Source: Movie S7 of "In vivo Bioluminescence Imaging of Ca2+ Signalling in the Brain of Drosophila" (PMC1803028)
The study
The authors express the calcium-sensitive bioluminescent reporter GFP-aequorin in chosen brain structures of Drosophila, expose the brain of the living, mounted fly, and count emitted photons over long recordings while applying drugs to the bath.

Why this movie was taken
It tests a dunce1 mutant. The dunce gene encodes a phosphodiesterase that regulates cAMP and is needed for normal learning and memory. The OK107 driver puts the reporter in the Kenyon cells of the mushroom bodies (calyx, cell bodies and lobes). Nicotine (100 µM, 1 min) is applied; KCl (70 mM, 1 min) follows 30 min after the nicotine as a positive control. Single whole-brain view; a printed label names the nicotine application. Colour is light emission, which rises with calcium, in pseudocolours (1-8 photons/pixel). Each frame sums 60 s of light and is shifted by 10 s from the one before, so neighbouring frames overlap in time. No clock or scale bar is visible in the frames seen.

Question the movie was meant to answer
In a dunce1 mutant, where and when does calcium-dependent light change in the mushroom bodies after nicotine and after KCl?

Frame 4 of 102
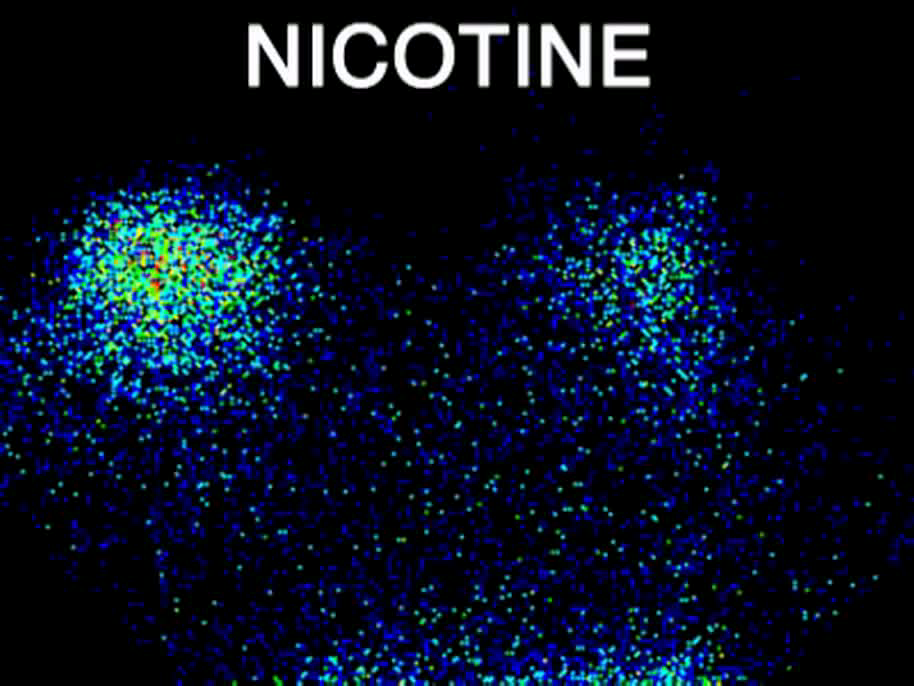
The Kenyon cells of both mushroom bodies have just begun an abrupt nicotine response, strongest around the calyces. When the drug label first appears, one frame earlier, the 60 s sum holds only scattered photons over both calyces; one 10 s step later both calyx regions glow. Resting emission is therefore low, and nearly all of this light is new. These neurons form the fly's olfactory memory centre. In the calyx their dendrites receive acetylcholine from projection neurons, and their axons run forward to the lobes. Nicotine mimics acetylcholine at nicotinic receptors, so it should depolarise the cells and let calcium in, both through the receptors and through voltage-gated channels. GFP-aequorin emits photons when it binds that calcium.

Losing the dunce phosphodiesterase is known to raise cAMP, which could alter channels, calcium stores or transmitter release. The experiment asks whether that changes the size, place or duration of the response.

One hemisphere's calyx region is a dense domain, and its partner gives less than half as much light. A third band is cut off at the front edge of the field and is brightest at the edge itself. It could be the medial lobes or tissue in front of them, so I leave it unnamed. The asymmetry could reflect unequal drug access, reporter or coelenterazine supply, or depth and tilt of the brain, rather than unequal calcium.

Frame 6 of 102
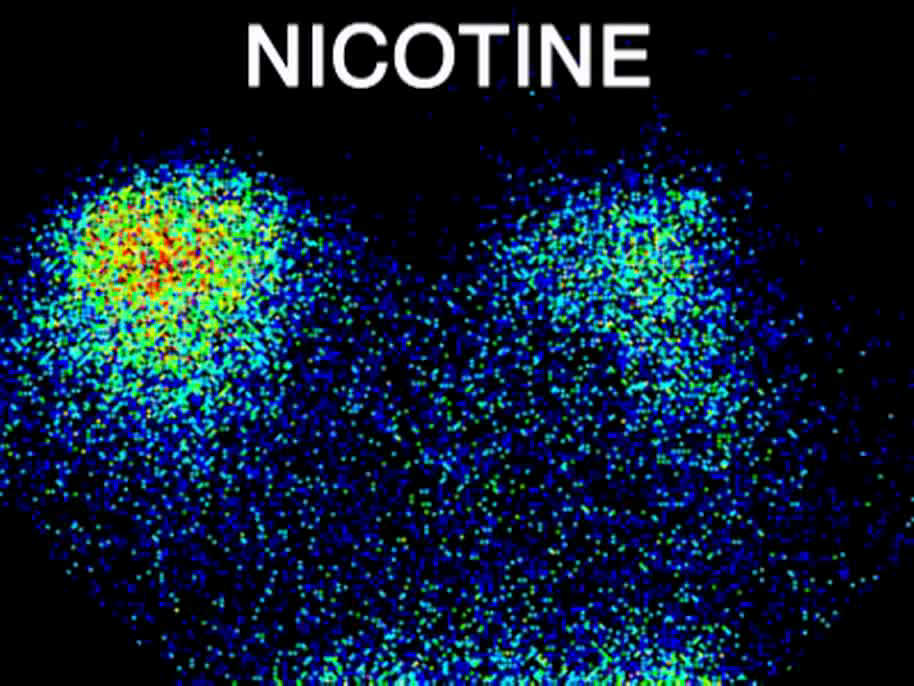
The Kenyon cells of both mushroom bodies keep adding calcium-dependent light, but the strongest burst is already behind them. Each image sums 60 s and the field was almost dark before nicotine, so almost nothing is dropping out yet and each gain is close to the light of the newest 10 s. In both calyx regions that gain gets smaller at every step, so calyx calcium probably peaked within the first 10 s or so of the response.

The outer margin on the stronger side, farthest from the lobes, behaves differently: its gains grow over these 20 s and its light rises about fourfold. This fits an early calyx response followed by a later one in the cell bodies around it, the order reported for nicotine in control flies (PMC4596083). Scattered light from a brightening core would not speed up while the core slows down.

The weaker side more than doubles and extends forward from the calyx, perhaps along the peduncle, where Kenyon cell axons leave. The band at the field's front edge gains about as much in proportion as the stronger calyx. Without a wild-type comparison, none of this can be assigned to dunce.

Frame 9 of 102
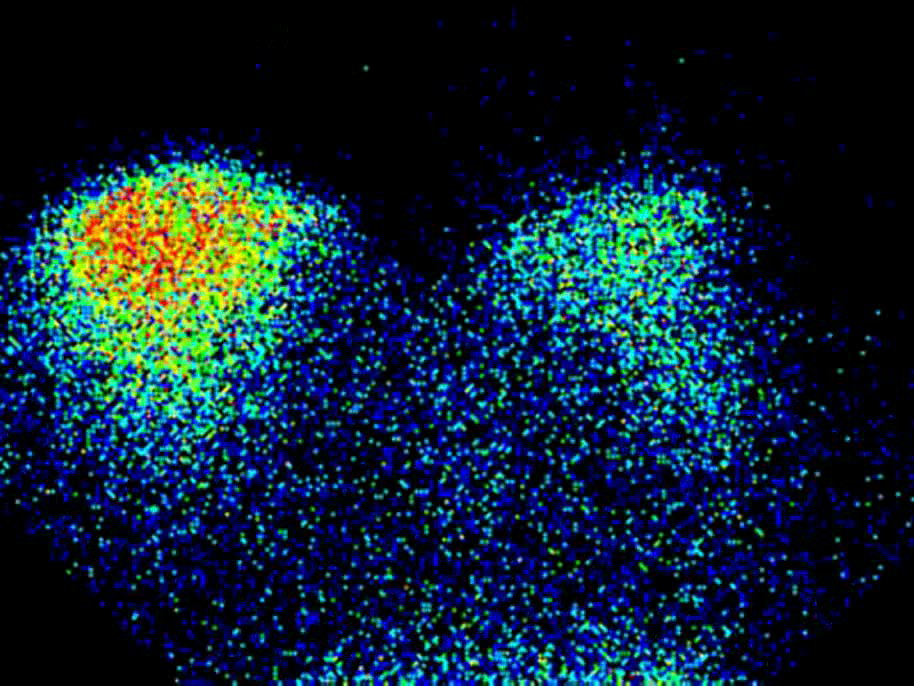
The Kenyon cells' outer cell-body layer is now the main site of new calcium-dependent light. The response on the stronger side spreads from the calyx core to its outer margin and along it to the midline-facing edge. Over these 30 s the crest of the margin gains about three-quarters and the midline-facing end roughly triples, against about a fifth for the calyx core. This suggests that cell bodies join in after the dendrites, probably because depolarisation or nicotine reaches them later.

In the last 10 s step only this margin still gains. Both calyces are flat and the band at the field's front edge has begun to fall, so most calcium entry in those places is already over. The core sits near the top of the display scale, which could hide small further gains, but the much dimmer partner calyx levels off in the same way.

The partner calyx gains about a third, in proportion similar to the stronger core, so the hemispheres still follow the same course at different brightness. The nicotine label has gone; the light that persists is largely the sum of the past minute.

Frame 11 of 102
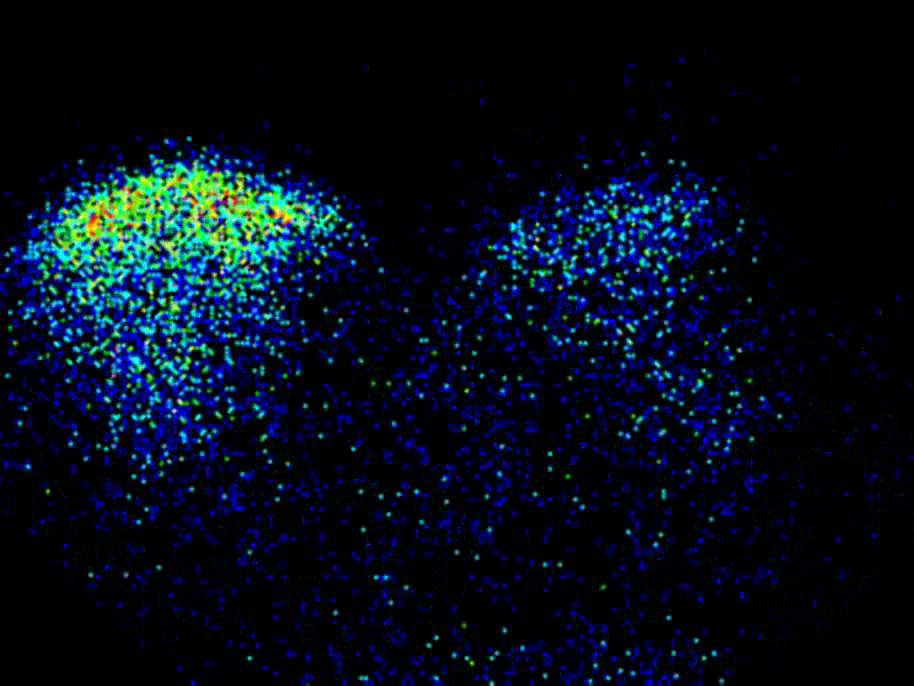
The Kenyon cells' nicotine response is now collapsing, and it leaves by layer, with the same timing in both hemispheres. The light falls sharply in one 10 s step and further in the next. In 60 s sums, so steep a drop means the intense opening burst is leaving the window about a minute after it began, so most of the calyx calcium entry was brief.

Both calyces fall to about a third of their peak together, so the stronger one has more light but not a longer response. The band at the field's front edge falls fastest, to about a tenth, and was therefore the briefest.

On the stronger side, the outer margin, farthest from the lobes, still holds about three-quarters of its peak and stands out as an arc that includes its midline-facing end. This fits its later start: its own burst is still inside the window. It is probably the layer of cell bodies around the calyx, where calcium may also clear more slowly. Receptor desensitisation, nicotine washout and calcium extrusion could all end the burst; aequorin consumption may contribute.

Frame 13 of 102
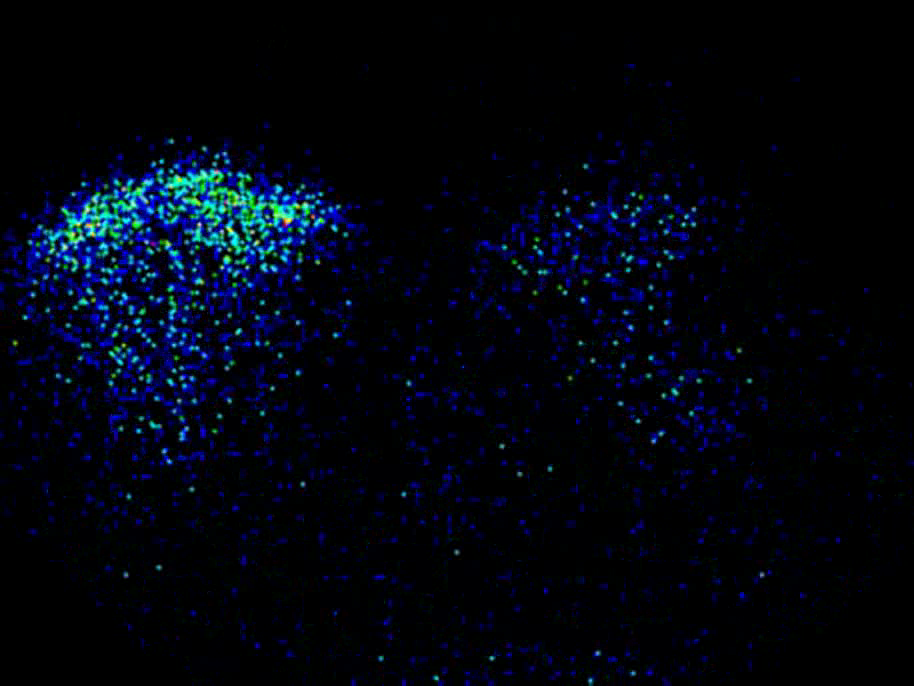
The Kenyon cells have now ended most of their nicotine response, and the last substantial emission comes from the outer rim on the stronger side. Over 20 s its broad domain thins to an arc, brightest toward its midline-facing end, while the tissue just inside the arc empties. The weaker calyx and the band at the field's front edge drop to scattered photons. Because much of this remaining light may date from up to a minute ago, calcium entry has probably almost stopped there.

The arc fits a layer of cell bodies capping the calyx, so somata outlast dendrites. Part of this is a later start, since the rim gained most about 20 s after the calyx; the rest may be slower clearance. Fine neurites, with more membrane per volume, generally clear calcium faster, and after odours, Kenyon cell somata show prolonged signals more often than their dendrites (PMC5960692). More reporter in the somata could also keep them visible longer. The rim is fading too, so this is a delayed and slower transient rather than a sustained response. Aequorin depletion remains possible, and KCl will help show how much usable reporter is left.

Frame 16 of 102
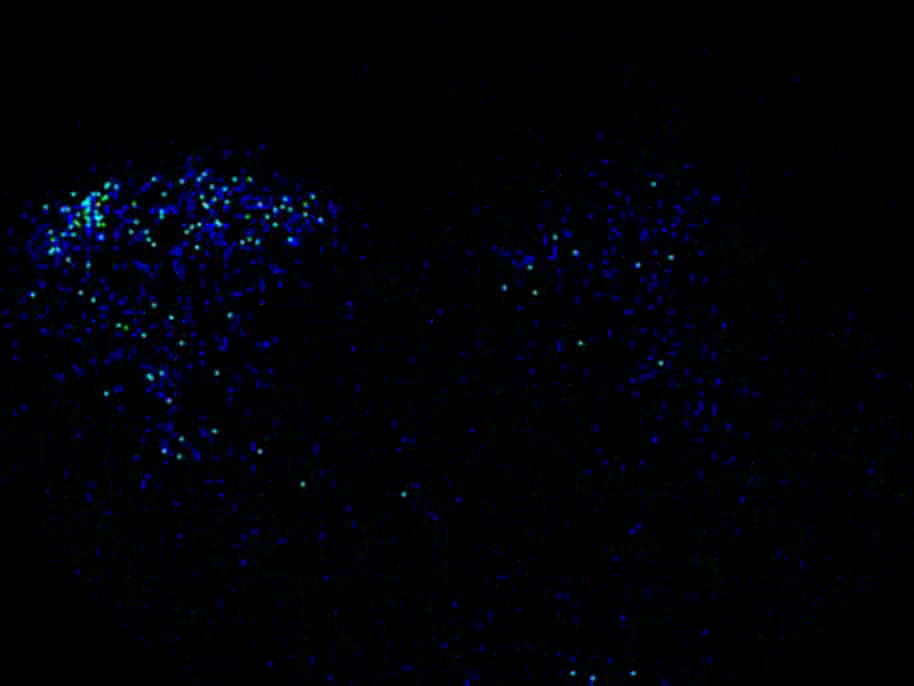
The Kenyon cells are returning close to their resting emission, and even the slow outer rim on the stronger side is almost spent. The rim thins steadily over 30 s. Because the current 60 s sum still contains the second half of the earlier one, most of that earlier rim light must have come from its first half, so the rim as a whole outlasted the calyx by only tens of seconds.

The midline-facing end, brightest 30 s ago, fades with the rest, and the last compact cluster sits at the rim's lateral end. A lateral group of cell bodies may clear calcium more slowly or have been exposed to nicotine for longer.

The other calyx gives only scattered photons, and the band at the field's front edge almost none. In front of each calyx a faint strand remains, better defined on the stronger side, probably Kenyon cell axons in the peduncles. Aequorin emission falls steeply as calcium drops, so a modest residual elevation could persist unseen. No second wave appears yet.

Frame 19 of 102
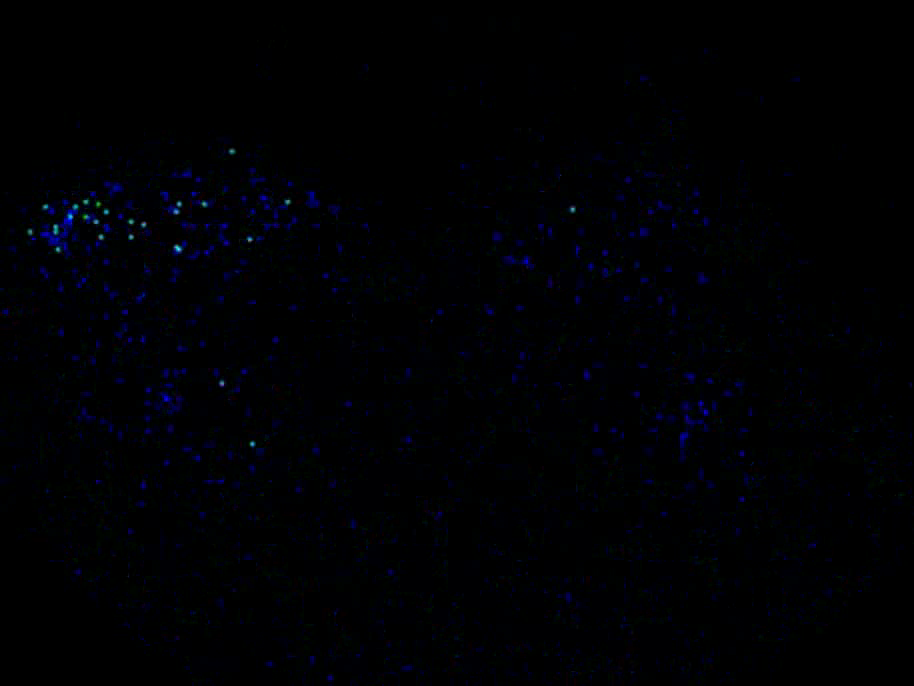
The Kenyon cells are in the last tail of the nicotine response. Most of the rim on the stronger side loses about three-quarters of its light over 30 s, its midline end included, while a small lateral group keeps emitting and fades more slowly. This 60 s sum shares no time with the one at frame 13, so these photons are not leftovers from the main burst. At that lateral end I should extend my estimate of the delay from tens of seconds to probably a minute or more.

A local cluster of cell bodies may be clearing calcium slowly, or still be weakly driven by residual nicotine. High resting emission or more reporter there could look similar, though the continuing decline favours a decaying response.

The paired groups in front of the calyces also persist, one on each side. They are faint, but each holds several times more photons than equal areas of tissue between the hemispheres, and the one on the weaker side fades least of all. Their place fits Kenyon cell axons in the peduncles, so a slow tail is probably not confined to cell bodies. The band at the field's front edge is now essentially silent.

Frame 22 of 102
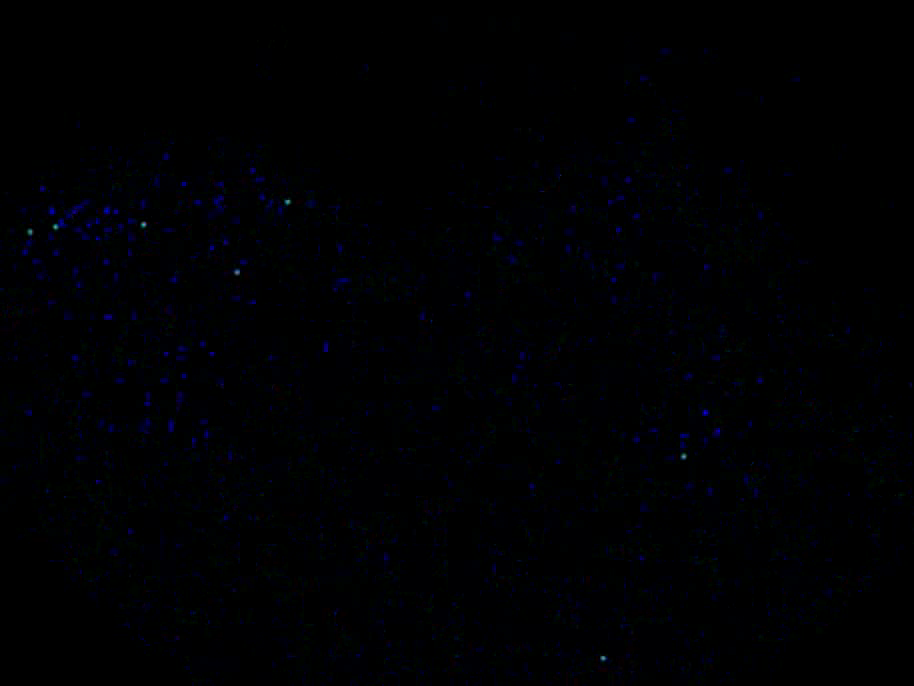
The Kenyon cells have now all but finished the nicotine response, and both mushroom bodies sit close to a dark resting state. The lateral group on the stronger side loses about half its light over 30 s, mostly from its brightest points, yet still stands out as the densest patch in the field. This weakens the idea that those cells simply have high resting emission, and favours a slow decay as pumps and exchangers remove calcium, or as the last nicotine leaves.

The paired groups in front of the calyces also hold on. The one on the stronger side is more diffuse but nearly as rich in photons as before, while its partner thins to about half. Tissue between the hemispheres is practically silent, so both are probably real, weak emission from deeper neurites such as the peduncles.

Because the field was also almost dark when nicotine arrived, this darkness looks like a return to rest, although spent aequorin could deepen it. No delayed second response is visible so far.

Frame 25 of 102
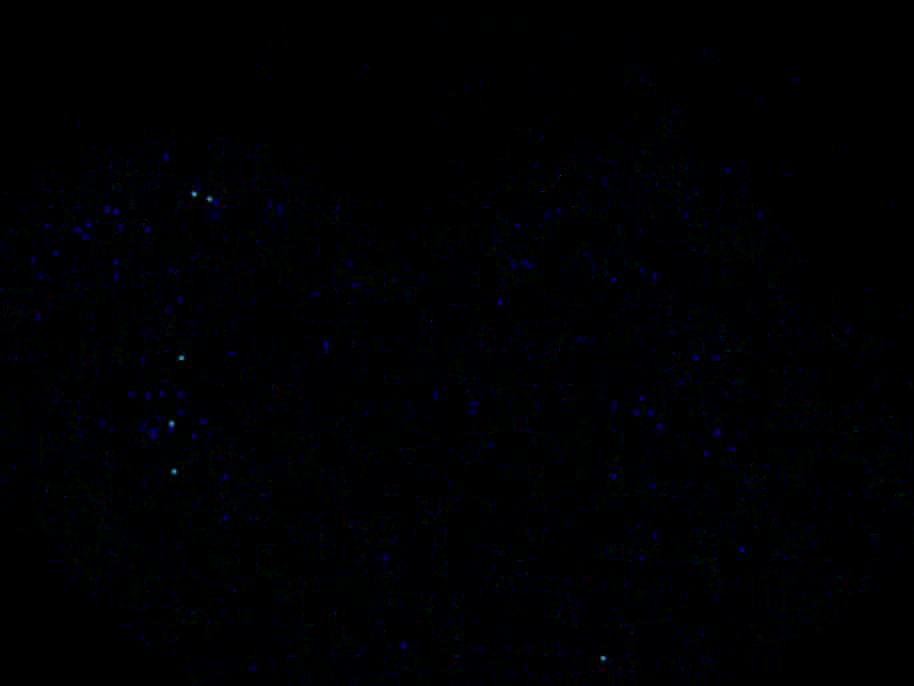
The Kenyon cells have settled further toward rest, and no second calcium wave has begun. The lateral cell-body group on the stronger side loses more photons over 30 s and now leaves only a sparse scatter. This sum shares no time with frame 19, so the few that remain are fresh emission: either the very end of slow calcium clearance or simply resting light, and the counts cannot separate these.

The faint paired groups between calyx and lobes also thin but persist, and the one on the stronger side is now about as visible as the fading rim. That could be low resting emission from deeper neurites rather than a nicotine tail. A few brighter points there come and go singly, as chance photon arrivals would, so I do not read them as new activity. Only a later challenge such as KCl can show whether this darkness means low calcium or spent aequorin.

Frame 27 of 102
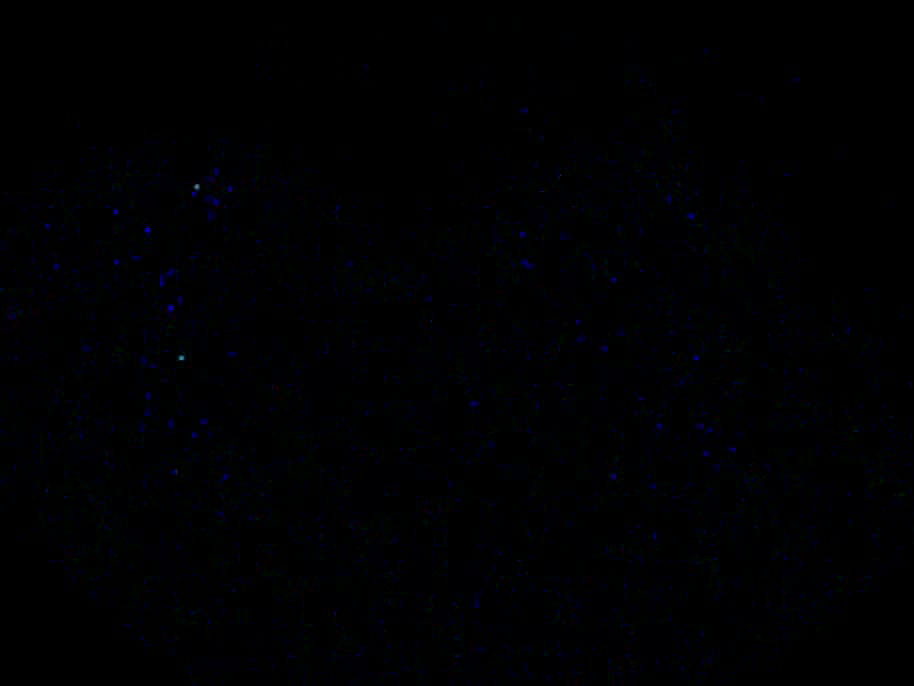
The Kenyon cells have essentially reached rest, and the lateral cell-body group that held out longest no longer stands apart from its surroundings. Its scatter roughly halves over 20 s. Two-thirds of each 60 s sum is shared, so the lost photons came mostly from the oldest 20 s and few new ones replaced them. This supports the end of a slow calcium tail rather than steady resting light. Counting from the main collapse, that tail lasted probably one to two minutes, long enough for slow extrusion from cell bodies or for the last nicotine to leave.

The faint group between calyx and lobes on the stronger side also thins, which weakens my suggestion of steady resting emission from deeper neurites. A handful of photons gathers at the crest of the rim, but this is within chance variation and does not mark a new response. Spent aequorin remains untested.

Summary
Nicotine activates acetylcholine receptors on Kenyon cells, calcium enters, and GFP-aequorin turns it into light. Times run from the nicotine label (frame 3), at 10 s per frame; each image sums 60 s, so onsets and decays are blurred. The field is almost dark at frame 3, and both calyx regions light up in the next step. Calyx gains shrink from then on, so the calyx burst was strongest in its first 10 s or so; the outer rim, probably cell bodies, gained most about 20 s later. Summed light peaks at frames 8 to 9 (+50 to +60 s), then collapses from frame 10, in both calyces together and later in the rim. A lateral rim group and paired strands, probably the peduncles, fade until about frame 27 (+240 s). No second wave follows through frame 80. KCl (label at frames 81 to 86) first lights the tip of a vertical lobe on the stronger side, then both vertical lobes and the medial lobes, and from frame 84 clearly the stronger calyx and cell-body region. Light peaks at frame 87; the lobes then collapse while the calyx and cell-body regions outlast them, and the field is nearly dark by frame 98.

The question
In this dunce1 fly, nicotine gives one fast transient in the calyx and cell-body regions, calyx first and rim later, lasting about a minute apart from a faint tail of two to three minutes. No lobe-shaped emission can be resolved during it; scattered light could hide some. The band at the field's front edge is not the medial lobes, because KCl shows them lying clear of the edge with the calyx scarcely shifted; it may be other tissue in front. KCl lights lobes and calyces on both sides, so aequorin was still usable, and the silence after nicotine is not simply spent reporter. In this study's nicotine movie without the mutation (Movie S4), the lobes give a delayed second response that is already rising about two to three minutes after nicotine. Nothing like it appears here. KCl comes 78 frames after nicotine, 13 min at this spacing rather than the stated 30 min, so part of the wait was probably cut and a response there cannot be excluded. One fly cannot assign the missing wave to dunce. In a later study dunce1 also lowered the first nicotine response while leaving its timing similar, whereas dunce RNAi raised it (PMC4596083).

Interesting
First, the lobes answer KCl strongly but show no delayed nicotine response (frames 28 to 80). I am confident for the time shown. Movie S6, where thapsigargin blocks that response, suggests it needs the endoplasmic reticulum store, so dunce may act on store release; that is a guess. Uncut recordings of many mutant and control flies, and a dunce rescue in Kenyon cells, would test it.

Second, the two drugs recruit the cells in opposite order: calyx first with nicotine, lobes first with KCl. Nicotine probably enters where dendritic receptors lie, whereas KCl depolarises every membrane it reaches, so access to the lobes may set its order. The order is clear; the cause is not. Faster imaging with the drugs delivered from different sides would help.

Third, the stronger side gives about two and a half times its partner's calyx and cell-body light with both nicotine and KCl, yet the vertical lobes are nearly equal with KCl. This favours calyx depth, tilt or local coelenterazine supply over a nicotine-specific or lateralised response. GFP fluorescence and detergent discharge of the remaining aequorin would separate these.

